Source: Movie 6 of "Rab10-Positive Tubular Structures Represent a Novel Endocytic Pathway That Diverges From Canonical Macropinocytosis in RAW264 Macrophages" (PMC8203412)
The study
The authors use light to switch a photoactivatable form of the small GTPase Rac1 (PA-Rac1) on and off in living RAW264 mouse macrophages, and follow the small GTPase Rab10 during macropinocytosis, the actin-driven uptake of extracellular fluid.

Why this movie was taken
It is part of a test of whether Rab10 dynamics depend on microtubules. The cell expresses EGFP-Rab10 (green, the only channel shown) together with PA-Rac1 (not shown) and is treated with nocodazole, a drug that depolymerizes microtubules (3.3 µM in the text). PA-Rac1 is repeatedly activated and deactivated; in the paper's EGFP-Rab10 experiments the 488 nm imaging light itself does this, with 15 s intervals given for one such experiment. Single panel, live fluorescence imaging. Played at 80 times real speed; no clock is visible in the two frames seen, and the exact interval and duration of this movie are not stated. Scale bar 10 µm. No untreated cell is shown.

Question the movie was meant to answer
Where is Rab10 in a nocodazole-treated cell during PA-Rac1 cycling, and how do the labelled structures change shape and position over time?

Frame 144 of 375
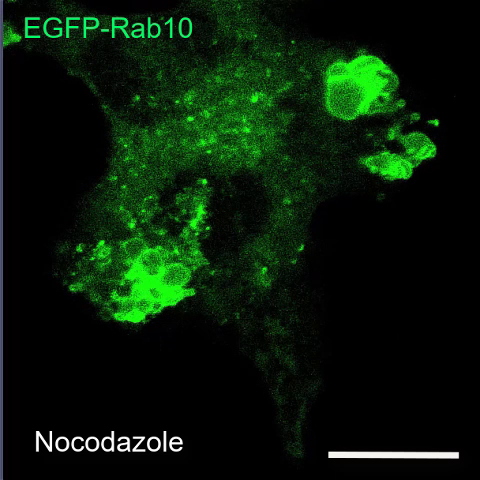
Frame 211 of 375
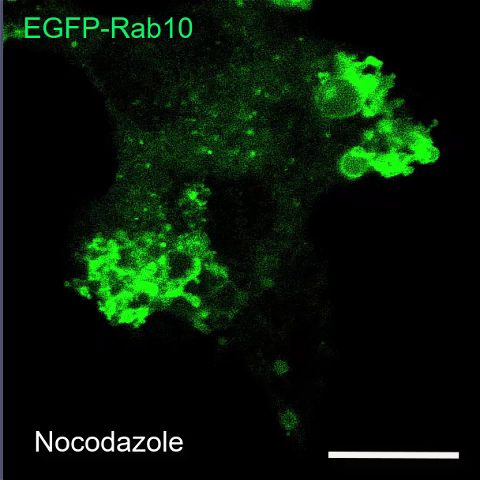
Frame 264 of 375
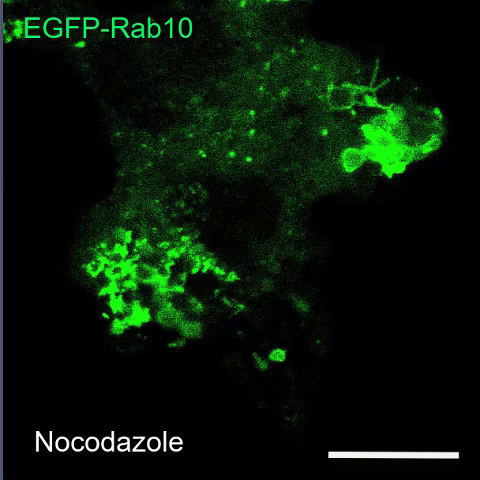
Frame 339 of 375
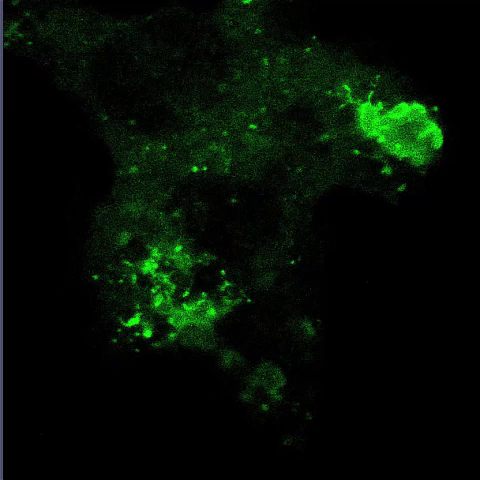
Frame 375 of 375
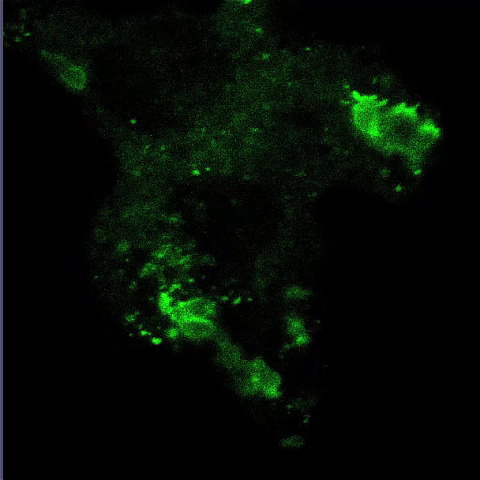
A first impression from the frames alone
Two separate collapses both leave short branched Rab10 processes. When the folds around the large compartment draw in (about frames 225-264), thin processes with some knob-like ends remain. When the lower cluster retracts toward the new compartments (about frames 289-310), a short branched tail is left on its lower side, also visible in the kymograph as a narrow tail that ends near frame 300. The repeat at two places suggests a common mechanism. Deflation or retraction may leave excess membrane area as passive tubules, with no motor pulling. That would make nocodazole block the elongation of tubules more than their formation. This is inference, as retraction fibres and fold edges could look similar.

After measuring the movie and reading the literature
Collapsing uptake cups leave short branched membrane remnants
In one macrophage treated with a drug against microtubules, clusters of Rab10-coated fluid-uptake cups thinned away at two places and left short branched threads whose measured outer ends stayed put, and similar remnants are seen in two untreated cells.

What decides the cause is missing: no membrane dye, actin, tubulin or EHD1 test was made in a nocodazole cell, and there is only one such movie. What follows concerns one cell, with two untreated cells for comparison.

Macrophages gulp fluid by raising folds of membrane into cups. Here light-driven Rac1 makes many open cups coated with Rab10, many of which collapse. The question is what they leave behind without microtubules.

The first reader's observation holds at both sites. Folds beside the large compartment thin between about frames 220 and 264, leaving a vertical thread, a knob-ended thread and a loop. At about frames 291-313 the lower cluster withdraws and leaves a branched tail. The left cluster breaks into short pieces too. The three outer ends I measured shifted only about 0.3-0.5 um while the mass withdrew, so these look left behind rather than sent out.

Two measurements speak against more. Thin length rises as body area falls, but part of that link is built into the method, and at one threshold the upper site shows no net gain. On the vertical thread, signal fell from 250 to 146 while its left flank fell from 220 to 23; the thread had been the outer edge of the mass. The threads may thus be folds that were there already, hidden by saturation. The lower event is also not simple deflation, since a neighbouring compartment enlarges.

The remnants are not special to nocodazole. In untreated Movie 2 one ring collapses into a spiky stub, its area falling from 1281 to 774 pixels and its skeleton doubling. Movie 7 shows similar remnants by eye, although its measurement did not. Untreated cells also send straight tubules from cups that are still full, so shrinkage cannot explain tubules in general.

The paper already reports collapse into tubules, and short tubules budding in nocodazole, and concludes that movement needs microtubules but budding may not. Figure 4C shows only an earlier time; Figures 1 and 3 and Supplementary Figure S1 show no nocodazole. The authors favour EHD1, not passive surplus membrane. Passive surface tubules and shrinkage-linked tubules are known elsewhere.

What is left as new is small: fixed outer ends and branched remnants, in one cell. Whether they are passive, protein-made or uncovered folds is untested.

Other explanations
The rivals overlap, so the figures are not exclusive.
1. Pre-existing fold edges or cup rims unmasked as a saturated mass dims (about 35%, raised after). For: the vertical thread was already the mass's outer edge, and signal falls at all three lines tested. Against: knobs, a loop and a tail with side branches look tubular in one plane.
2. Protein-driven tubulation by Rab10, EHBP1 and EHD1 without microtubules (about 35% as a contributor). For: both proteins are on these structures and the authors propose it. Against: no outward tip growth was measured at three ends.
3. Retraction fibres outside the cell (about 10%). For: fixed ends; the upper vertical tip reaches the cell boundary. Against: the lower tail lies within cytosol signal.
4. Actin or residual microtubules holding the ends: untestable, neither was imaged.
5. Focus change or bleaching alone (about 5-10%). For: brightness oscillates and falls. Against: the same tips are followed across several oscillations and the geometry changes.

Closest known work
PMC8203412 (opened, passages and figures): nearest; same movie, cup collapse into tubules and short tubules in nocodazole. Left as new: only the fixed outer ends and branched form at two sites in one cell.
PMC9203271 (opened, passages): osmotic shrinkage of closed macrophage macropinosomes facilitates tubular extensions; Rab10 cups are open.
PMC9630563 (opened, passages; review): shrinkage, then crenation, BAR proteins and tubules; SNX1 was not found on Rab10 tubules.
PMC4490354 (opened, passages): excess cell-surface membrane is stored passively as tubular invaginations, formed despite ATP depletion or cytochalasin D; different trigger.
PMC10787898 (opened, passages): passive cholesterol-dependent tubules suggested to capture excess membrane in de-adhering HeLa cells.
PMC8325962 (opened, passages): protein-driven JIP4/Phafin2 tubules on macropinosomes.

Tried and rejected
Outward growth before shrinkage: not seen at the ends measured.
Restricted to nocodazole: rejected, untreated Movies 2 and 7 show similar remnants.
Area-length link at four thresholds and frame to frame: negative everywhere, but partly built in, and no net upper gain at threshold 140.
Unmasking test: signal on three lines falls together with the flanks, which favours uncovering or thinning over new growth.
Movie 7 measurement: body fell from about 1450 to 780 px, thin length did not rise, though threads are visible; the measure is insensitive there.
Retraction fibres: unlikely for the lower tail, open for the upper tip.

